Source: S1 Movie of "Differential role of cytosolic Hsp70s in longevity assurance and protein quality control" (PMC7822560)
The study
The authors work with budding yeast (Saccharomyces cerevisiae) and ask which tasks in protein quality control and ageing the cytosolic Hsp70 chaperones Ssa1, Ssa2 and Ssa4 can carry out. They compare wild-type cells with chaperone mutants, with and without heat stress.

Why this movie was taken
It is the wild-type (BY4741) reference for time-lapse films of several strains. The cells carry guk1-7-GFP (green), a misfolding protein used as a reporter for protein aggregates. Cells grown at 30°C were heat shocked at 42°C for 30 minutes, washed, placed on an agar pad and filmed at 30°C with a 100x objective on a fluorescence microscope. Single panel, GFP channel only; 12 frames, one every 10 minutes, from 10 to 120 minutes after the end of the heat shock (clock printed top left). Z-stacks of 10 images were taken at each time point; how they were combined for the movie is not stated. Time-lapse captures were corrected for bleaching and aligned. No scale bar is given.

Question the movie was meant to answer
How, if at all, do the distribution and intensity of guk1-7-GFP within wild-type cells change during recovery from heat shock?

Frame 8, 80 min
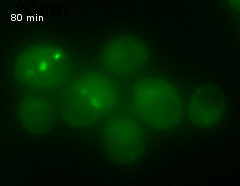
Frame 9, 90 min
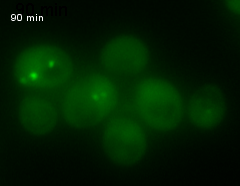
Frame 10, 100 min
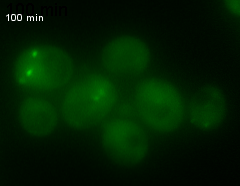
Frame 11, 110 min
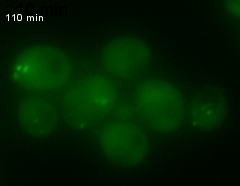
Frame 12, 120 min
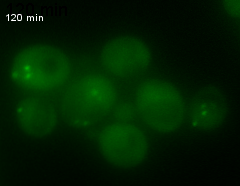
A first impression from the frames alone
Small foci appear late, within about 20 min of one another, in cells or regions that had looked clear. Seen: the rightmost cell shows a cortical focus at 100 min and several inner and cortical foci at 110-120 min. The lower-left cell, without a clear focus since 40 min, has a speck at 110 min and a brighter cortical focus at 120 min. The left-centre cell gains one or two cortical foci. Other cells stay clear, so a global brightness or bleach-correction change is a poor explanation. Inference: a second aggregation wave could come from newly made or incompletely refolded reporter, falling chaperone levels as the heat response ends, or imaging stress. Similar late foci in companion ssa films suggest a general cause.

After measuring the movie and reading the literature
A few protein clumps appear late after heat-shock clearance
In a film of seven normal yeast cells recovering from heat shock, small clumps of a faulty test protein appear at about 90-120 minutes in three cells, only one of which had been wholly clear, and similar late clumps appear in two chaperone-mutant films; the cause is untested.

The late foci are real, but few. Whether they are a second wave of aggregation cannot be tested here: there is no unshocked filmed control, translation block, old/new label or raw z-stack.

Seven wild-type cells can be followed. Late foci arise in three. Only the lower-left cell meets a strict rule, clear for at least three frames and then positive: spot score 2.8-4.5 at 50-100 min, 8.4 at 110, about 19-20 at 120. The left-centre cell gains foci at the pole away from a deposit it never lost (at most 4.4 before, 13.5 and 12.5 after), beside a bud-like body. The rightmost cell dims to 5.0 at 60 min and rises to 22.5, without having been wholly clear; its rise starts nearer 80-90 min than 100. Of four cleared wild-type cells, one regains foci and three do not. Those clear neighbours rule out gain change as the cause.

Two of three other films show related events. In ssa1del ssa2del, both cells without foci from the start acquire them by 90-120 min; these are first foci, not returns. With SSA4 overproduced, one of four cells clear for three frames gains lasting foci (4.2 to 42), and two others dim and recover without clearing. Onsets spread from about 30 to 110 min, so synchrony is not general. hsp104del never clears. There, 1 of 260 late peaks lacked earlier signal and 1 of 812 flickered, so imaging is stable; but its foci hardly move, so it does not exclude a mobile focus passing out of view. One ssa1/2del focus did vanish and return.

The plainest explanation is ordinary foci of an unstable reporter. Unstressed cells have them: about 9-17% of wild type, 70-76% of ssa1/2del and 35-41% with SSA4. PMC9636550, the nearest paper opened, says guk1-7 is partly misfolded at 30C and may be fed, newly made, to existing aggregates. That the late material is new protein is inference. Three of seven exceeds baseline; one of four does not separate from it. Imaging or pad stress and remnants regrowing or coming into focus remain open.

The source paper does not report the event in the text and figures read. Fig 3E follows tracked foci; Figs 1F, 3D and S1G stop at 60 min and Fig 5 at 40. What is left as new is a sighting in a few cells. Counting births and losses of foci in the deposited raw stacks, with an unshocked filmed control, would decide whether it matters.

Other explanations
1. Imaging or pad stress, about 20%. For: 10-slice stacks every 10 min, YPD to synthetic pad, late onset. Against: mutant onsets spread over about 30-110 min; cells keep growing; neighbours under the same light stay clear. Untested without an unshocked filmed control.
2. Old foci or remnants moving into view or regrowing, about 22%. For: projection unstated; weak spots persist in the rightmost WT cell and two SSA4 cells; an ssa1/2del focus falls from 19.0 to 2.5 and returns, so a mobile focus can be missed. Against: lower-left WT cell is clear for six frames and the ssa1/2del lower-left for eight; edge sharpness steady. The hsp104del null (births 1 of 260, flicker 1 of 812) shows stable imaging, but its foci are dense and nearly immobile, so it cannot exclude depth movement of a mobile focus; 21 of its 87 tracked spots varied more than fivefold.
3. Gain, noise or bleach correction, about 3%: neighbours clear in the same frames.
4. Falling heat-response chaperones: variant of the favoured reading, untested; early foci with SSA4 under a constitutive promoter lend it no support.

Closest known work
Nearest: PMC9636550 (opened). Same: guk1-7 reporters, agar-pad time-lapse after heat shock, partial misfolding at 30C. Differs: scores the last frame an aggregate is visible and 60 min recovery; passages read report no new foci after clearance. Left as new: only the sight of foci appearing at about 90-120 min in a few cells.
PMC10342647 (opened): Guk1-9-GFP/Rho1.C17R foci clear within about 1 h via Hsp104; no reappearance in passages read.
PMC7568574 (opened): Hsp104-GFP foci in glucose starvation and in some unstressed cells; other stress and marker.
PMC7718758 (opened): excitation light affects yeast growth by dose; no aggregation passages found.
PMC5376668 (not opened, abstract): blue light drives Msn2 via peroxide.
PMC7822560 (opened): baseline foci at 30C.

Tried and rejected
Gain/noise rejected by clear neighbours. Field-wide focus change at 100-120 not seen in edge slope. Synchrony as a general feature rejected: mutant onsets spread. "Cleared cells re-form foci" as a general claim narrowed after the strict count. Claims that the rightmost WT cell and two SSA4 cells cleared were dropped: they never pass 3 clear frames. Fixed-position stability test on the ssa1/2del static cell unusable because of drift. Early masks clipped cells or caught the time label; redone in checks, though the ssa1/2del top-left at 80 min and small-right at 120 min foci, visible in checks, are still missed by the masks.

